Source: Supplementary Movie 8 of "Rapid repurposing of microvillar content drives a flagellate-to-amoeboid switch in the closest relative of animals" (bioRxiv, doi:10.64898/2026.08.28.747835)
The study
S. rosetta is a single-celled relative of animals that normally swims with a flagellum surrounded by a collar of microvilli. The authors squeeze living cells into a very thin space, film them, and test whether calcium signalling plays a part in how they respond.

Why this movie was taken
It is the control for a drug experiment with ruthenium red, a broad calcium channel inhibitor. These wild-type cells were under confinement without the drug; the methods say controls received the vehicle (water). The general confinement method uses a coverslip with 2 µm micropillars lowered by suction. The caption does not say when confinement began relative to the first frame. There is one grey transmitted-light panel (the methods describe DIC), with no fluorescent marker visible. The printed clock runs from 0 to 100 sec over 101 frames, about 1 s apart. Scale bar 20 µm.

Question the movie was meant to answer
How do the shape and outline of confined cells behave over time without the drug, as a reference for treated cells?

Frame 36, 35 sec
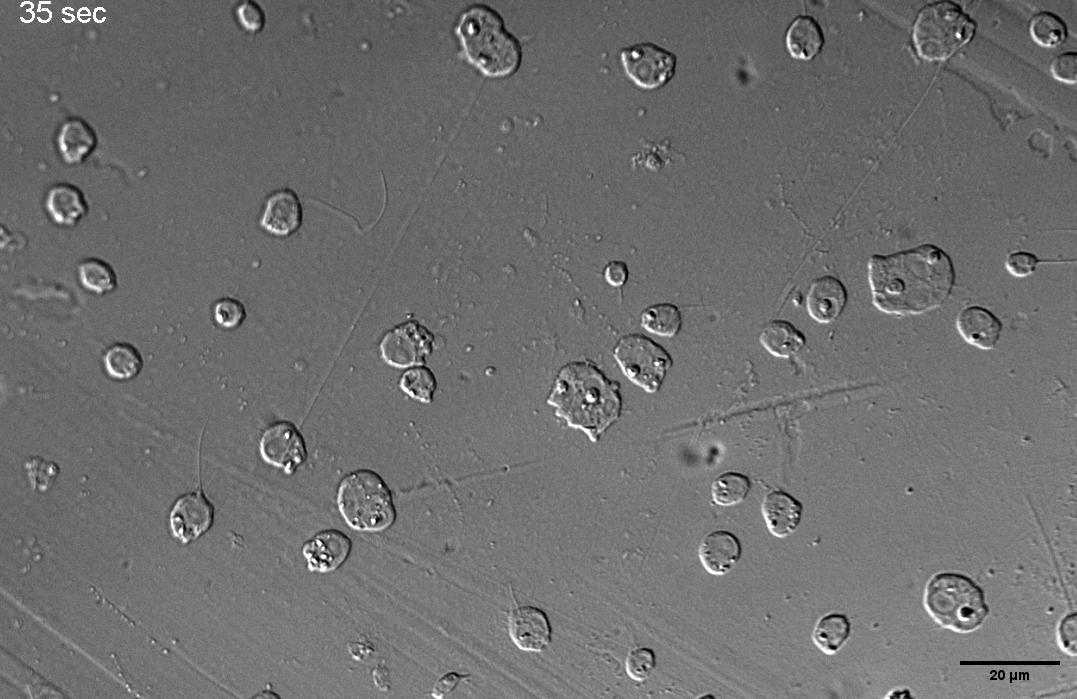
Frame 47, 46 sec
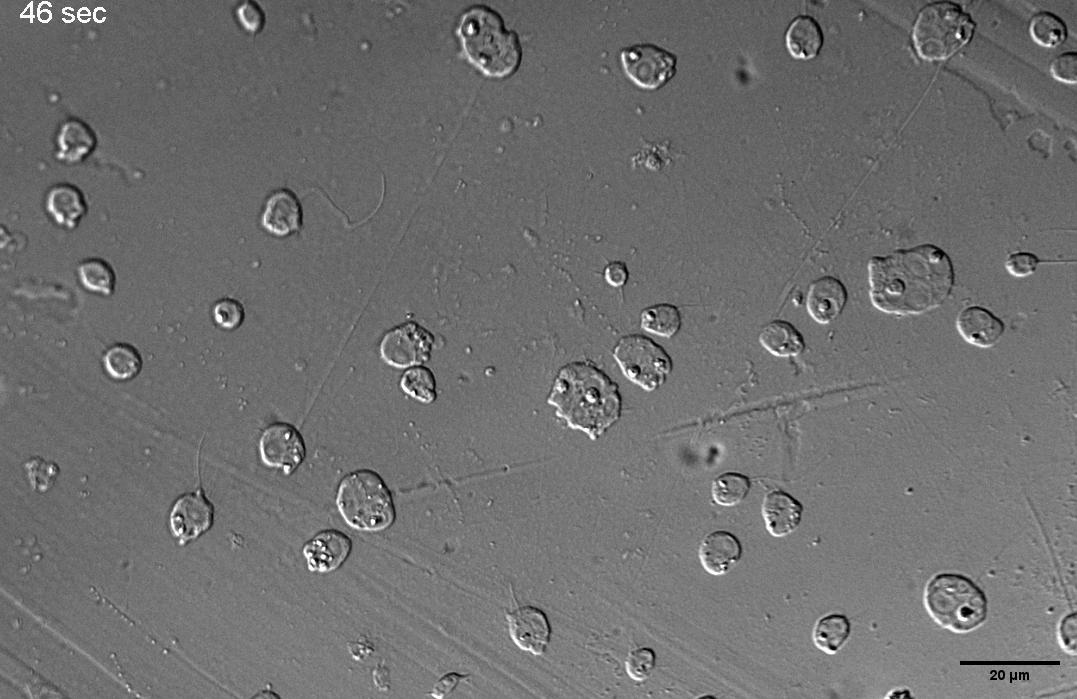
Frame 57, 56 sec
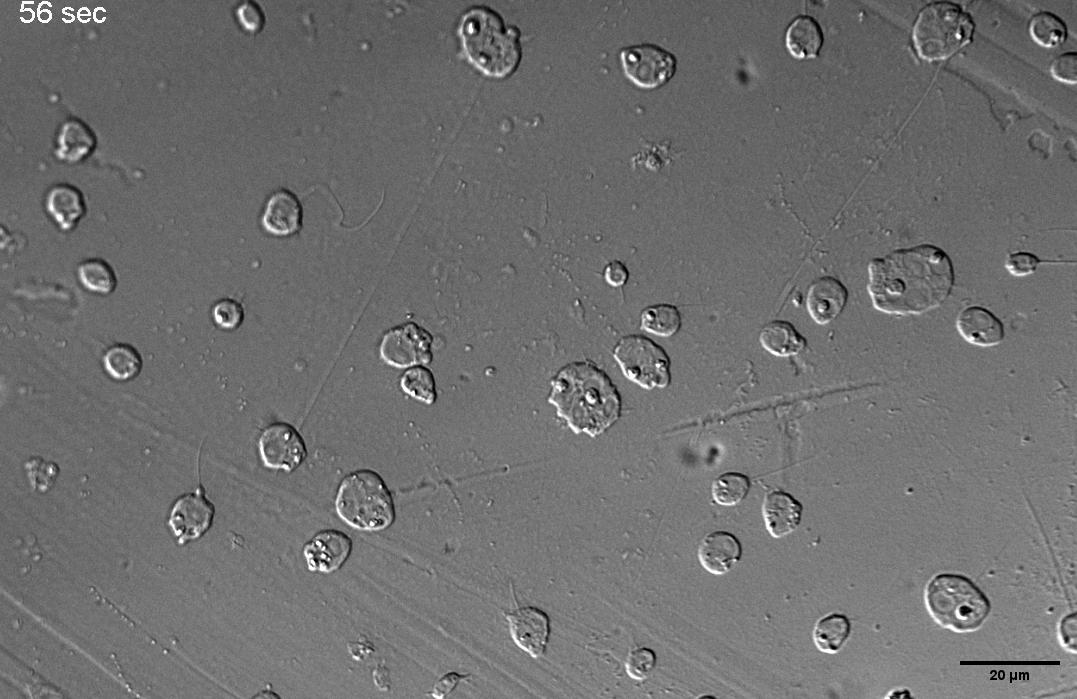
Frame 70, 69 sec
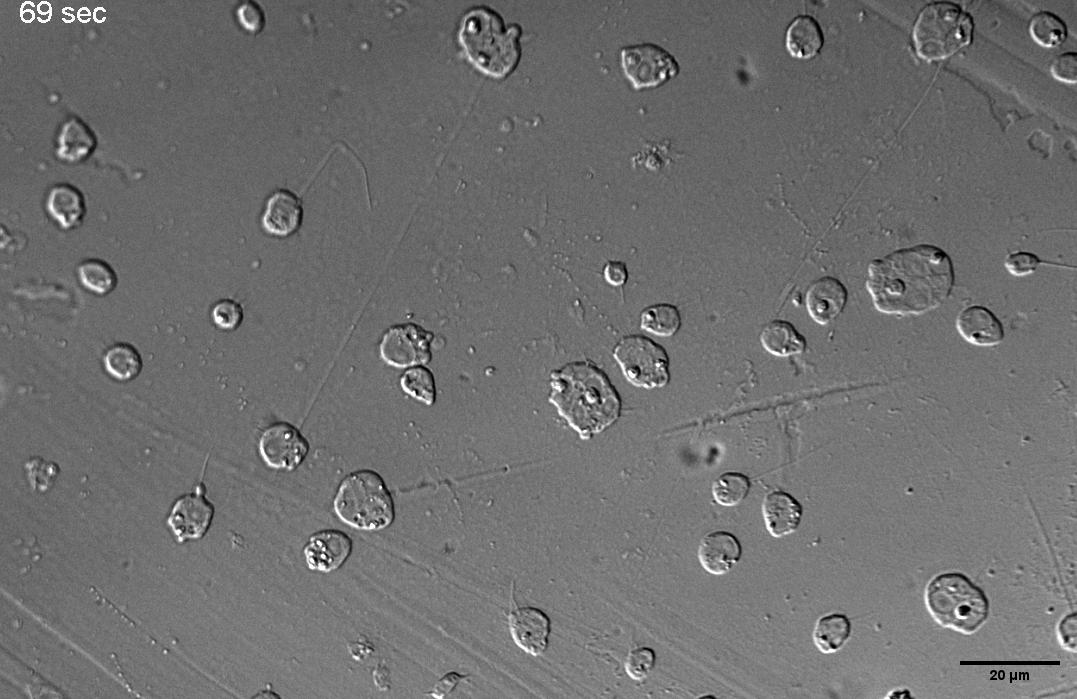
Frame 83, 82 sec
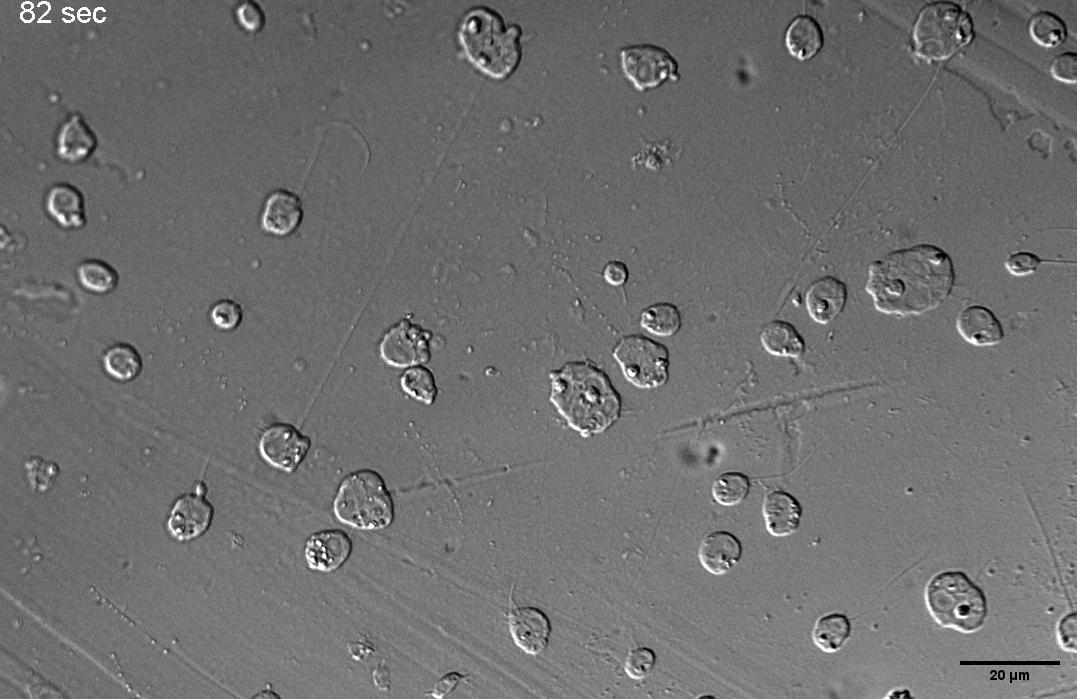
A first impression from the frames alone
A bead grows at the flagellar base as the shaft shortens, large enough to hold the missing flagellar membrane. Seen: the sharp shaft falls from about 20 to about 5 µm. A small swelling at its base from about 40 sec becomes an elongated bead on a narrow neck, roughly 2 µm wide and 3 µm long by my reading of the close-up. Known: eukaryotic flagella are about 0.2 to 0.3 µm thick. Inference: 15 µm of lost shaft carries roughly 10 to 14 µm² of membrane, similar to the surface of a bead that size. The flagellar membrane may therefore pool at the base while the axoneme is pulled in, coiled or taken apart, which differs from folding the whole flagellum onto the cell surface. A collar of microvilli collapsing around the base, or an apical bleb, would look similar. The opposite pole keeps forming lobes throughout.

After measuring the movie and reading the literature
A bleb-like bead forms under a shortening flagellum
In one squeezed choanoflagellate a rounded bead slowly swells at the foot of its shrinking flagellum, but the flagellum was already shrinking before the bead appeared, and one drug-treated cell lost even more flagellum with no bead, so the bead may well be an ordinary bulge of the cell surface, although what fills it was never tested.

What fills the bead could not be tested: there is no label and no z-stack, and only one bead was found. Two tests of a simple membrane exchange, its start and its stop, came out against it.

The bead itself is real. In the lower-left cell the flagellum shortens while staying sharp, from about 20 µm by eye (17.8 by tracker) to about 5-6 µm, and a necked swelling appears where it joins the body around frame 36-37. It reaches about 3.2 by 1.7 µm. Drift is below 0.4 px, and the shaft is in focus through the main shortening.

The first reader proposed that the missing flagellar membrane collects in the bead. Between frames 35 and 65 the two do trade off. Yet in frames 1-35 the shaft already loses about 5 µm with no bead, and in frames 65-85 the bead still grows while the shaft barely changes. The area match is loose: about 10-15 µm2 in the bead against 5-7.5 µm2 on the length lost after onset. Errors are large enough that a part contribution remains possible. Volume says more: roughly 3-5 µm3 in the bead against about 0.6 µm3 in the lost flagellum. Most of the contents therefore came from elsewhere, if the bead is roughly round in section.

The paired drug movie gives one comparison. A single ruthenium red cell retracts from about 23 to 5 µm in 100 s with no basal bead. Flagellar loss thus need not make a bead. The paper reports reduced blebbing in this drug (Fig 2M), which fits a bleb, but one cell cannot show that the drug removed the bead.

My reading, at about 60%, is a bleb-like apical bulge that lifts the flagellar base. The same cell raises and lowers a slow lobe at its other pole. Three measurements go against me: the bead does not retract for 65 s, it sits exactly at the base, and it grows fastest while the shaft shortens fastest.

The paper reports flagellar retraction and reuse of microvillar membrane but, in the passages and figures opened (Figs 1, 2, 3, 5, S3), no basal bead. Fig 3F does not separate flagellar from microvillar membrane. The nearest paper opened, the 2021 eLife study, reports the same blebs and retraction. What remains new is one time course of a bulge at a retracting flagellum's base. A side lead, also one cell, is that retraction proceeds in ruthenium red.

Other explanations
1. Flagellar membrane pools in the bead (first reader): about 15% as main source. For: trade-off in frames 35-65; bead area ~10-15 µm2 is of the order of the ~10 µm2 carried by 13 µm of shaft. Against: no bead during the first ~5 µm of loss; about 7-8 µm lost after onset supplies only ~5-7.5 µm2, less if 2 µm is merely hidden; growth continues when shortening stalls; no bead in the ruthenium red cell. Area errors of roughly 1.5-fold mean a part contribution is not excluded. 
2. Collar microvilli collapsing or giving membrane at the apex: about 13%. For: the paper shows microvillar membrane entering the body (Fig 3F). Against: thin oblique lines beside the shaft remain visible outside the bead in about frames 1-58, though collar state cannot be scored. 
3. Coiled or bundled axoneme inside the bead: about 6%. No internal structure is resolved; the bead is saturated. 
4. Tilt, defocus or drift artefact: about 3% (sharp shaft, stable debris). 
Other: about 3%.

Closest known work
PMC7895527 (2021 eLife, same group of findings in the same species; opened by keyword): the nearest paper. Same 2 µm confinement, protrusions within seconds, flagellar retraction within minutes. The words swelling, vesicle, base of the flagellum and flagellar membrane gave no hit; its videos were not viewed, so a bead there is possible. 
PMC12659703 (chytrid cilium remodelling; opened by keyword): cilium retracted into the body over ~2 h, coiled, axoneme fraying; no basal bead in the passages read. It cites Venard et al. 2020, which I did not find. 
PMC6699714 (primary cilium shedding versus resorption; search result only, not opened). 
What is left as new: one time course of a necked apical bulge at the base of a retracting flagellum, with no mechanism shown.

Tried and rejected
Two tip trackers failed: a check locked on fixed debris at x~226; a check returned zero because its threshold was too strict. A check, with a corridor and background subtraction, is used; it reads about 2 µm short of my by-eye length in frame 1. The radial kymograph was centred off the cell, so it and the area series are not used. The bright spot on the ruthenium red shaft near frame 76 lies at the tip, not the base, with loose particles nearby. A curved-flagellum cell at upper left of the main movie has no basal bead through frame 99, but its shortening was not measured. Movie 9 lengths use hand-picked tips, error about 1 µm, and read 3.1 µm in frame 88 and 4.7 µm in frame 101.

